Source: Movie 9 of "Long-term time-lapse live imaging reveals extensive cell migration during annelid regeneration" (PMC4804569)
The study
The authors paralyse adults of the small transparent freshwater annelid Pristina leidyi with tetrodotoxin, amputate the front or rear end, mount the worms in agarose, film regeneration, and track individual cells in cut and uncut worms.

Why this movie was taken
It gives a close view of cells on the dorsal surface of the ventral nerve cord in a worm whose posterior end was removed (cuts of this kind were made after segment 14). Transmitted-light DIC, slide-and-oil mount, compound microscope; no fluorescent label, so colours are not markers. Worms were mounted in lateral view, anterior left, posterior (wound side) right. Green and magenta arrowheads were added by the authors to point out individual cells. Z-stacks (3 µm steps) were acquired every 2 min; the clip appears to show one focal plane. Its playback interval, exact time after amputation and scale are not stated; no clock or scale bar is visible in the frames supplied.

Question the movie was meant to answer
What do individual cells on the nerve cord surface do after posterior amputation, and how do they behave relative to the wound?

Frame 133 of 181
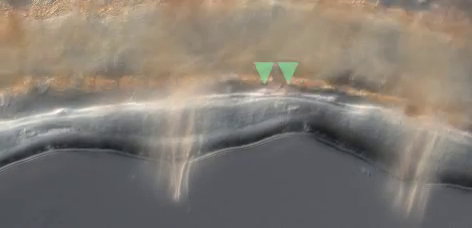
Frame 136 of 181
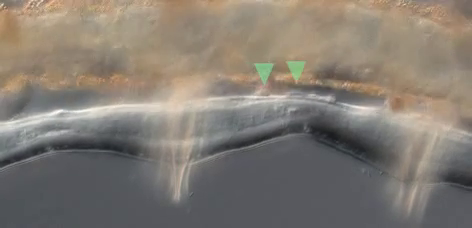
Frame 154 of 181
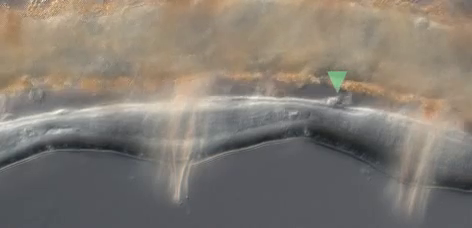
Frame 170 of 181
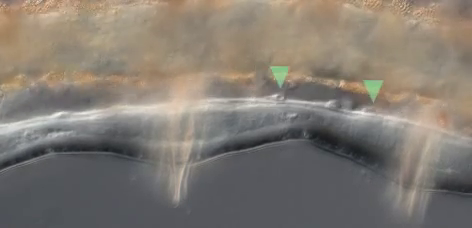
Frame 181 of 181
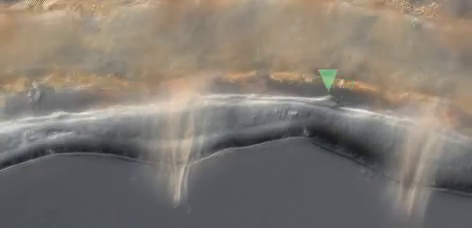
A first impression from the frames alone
Woundward movement changes late from slow single crawlers to fast, successive runs. Seen: the early headward cell averaged about 0.4 µm per minute, and early woundward cells also advanced slowly. After about frame 140, successive flagged cells run along the same path at roughly 2.5-3 µm per minute and reach the same hump around frames 150, 165, 175 and 181. No headward flagged cell appears in this phase. Inference: this may be a timed switch in motility state, a track conditioned by earlier cells (leader-follower migration), or a guidance cue arriving hours after the cut. The rise in speed is as notable as the direction, because a purely directional cue need not raise speed about sevenfold. The flags are selected and few, so the shortening arrival intervals are only suggestive.

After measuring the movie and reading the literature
Fast cells late, but not a one-time switch
In one tail-cut worm three cells really do race along the nerve cord toward the wound late in the clip, but slow cells crawl beside them, and the authors' tracks of what is very probably the same worm show equally fast runs within about two hours of the cut.

First, what could not be tested: there is no second posterior-cut worm among the movies, no full stack and no ablation, so cause is open and every claim below is about one worm.

After the tail is cut, spindle-shaped cells that the authors call sliders, probably annelid neoblasts, crawl along the top of the nerve cord. The first reader saw slow crawling, then fast successive woundward runs, and suggested a timed switch, a conditioned track or a late cue.

Three fast runs are real. With the 50 µm bar and 2 min clock of Movie 8, four early flagged cells move at about 0.2-0.4 µm/min, while three late runs reach 3.1, about 2.1 and about 4.5 µm/min, the last from only four flags. Cell bodies lie under the flags and the worm does not drift. But the late phase is mixed: one woundward cell stays near 0.56 µm/min through frames 129-176, and the early headward cell seems to reverse and continue slowly woundward.

The decisive test is Movie 7, the authors' tracks from a posterior amputee. With a 2.5 h clock shift, 27 of 27 overlapping slider dots match the Movie 8 flags, against 0-13 after x shifts of 30 µm or more, so it is very probably this worm. It holds two clear woundward runs of 4.2 and 3.7 µm/min at 1.5-2.1 h, and 34 of 38 measurable steps at 1-3 h are at least 2 µm/min. Fast headward steps follow at 11-14 h, 8 of 23. A single switch, or a cue that comes only hours after the cut, is therefore not supported. Leader-follower guidance is untested.

One result goes against calling the timing mere chance. Movie 7 has only one measurable fast step between 3 and 9 h, before fast steps return. Slider traffic may come in waves. The measure sees only well-separated dots and the tracks were picked by eye, so I give this about 20%.

The source paper already holds the core. Fig 7d labels a faster and a slower slider in these same frames. Fig 5 plots early and late rises in slider displacement, and Fig 4l shows the posterior bias. The text puts most directional slider movement at 10-20 hpa and warns of uneven sampling. It does not name a switch or waves. The absolute hours remain uncertain, as Fig 7c and my alignment differ by about 2 h. I rate this as an ordinary, already illustrated mixture of slider speeds.

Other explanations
1. Waves: early fast runs, a lull, then a second group. For: 34 fast steps at 1-3 h, 1 at 3-9 h, 4 at 9-11 h, 21 at 11-14 h, 20 at 14-23 h; Fig 5 shows a similar early and late pattern. Against: one worm, tracks picked by eye, measure biased to fast steps. About 22%.
2. Single timed motility switch or a cue that arrives only hours after the cut. For: within this clip, 0 clear fast sliders early and 3 late. Against: fast woundward runs at 1-2 h in Movie 7; a slow cell persists late. About 4%.
3. Leader-follower track conditioning. For: same path reused. Against: the cord is the usual slider route (47 of 55 tracks) and fast cells catch slow ones. Cannot be tested without ablation. About 4%.
4. Drift, focus or arrowhead artefact. Against: fixed landmarks, bodies under the flags. Cells in other focal planes could still be missed. About 5%.

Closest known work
PMC4804569 (opened, source paper) is the nearest: same cells and frames, fast and slow sliders shown together (Fig 7d), displacement over time (Fig 5). What is left as new is only the unproved suggestion that fast runs are clustered in time in one worm.
PMC5911572 (opened, Capitella teleta): migration toward a posterior wound inferred by EdU in fixed tissue; no single-cell speeds in the passages read.
PMC3353931 and PMC11014941: search openings only, not opened; neoblast comparison and Pristina cell atlas.
Five searches found no report of a timed speed switch in annelid neoblasts.

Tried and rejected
Drift: rejected (the changing vertical offset of one low-contrast cuticle patch was treated as a registration error). Early fast streaks as hidden sliders: rejected (round granular cell). Movie 8 wide kymograph: too noisy at fast speeds, silence not counted. First Movie 7 extraction gave no output; replaced by differencing. Controls: the same step measure gave 0 of 7 steps at 2 µm/min or more in the uncut movie and 8 of 38 in the anterior-cut movie, but it is not restricted by tissue and these are every-second-frame decodes, so steps span twice as many frames; a weak comparison only. Statement in my first draft that the 28 of 28 match used a fixed distance is refined: the measure mixes minutes and µm (threshold 12), and was retested with null shifts.

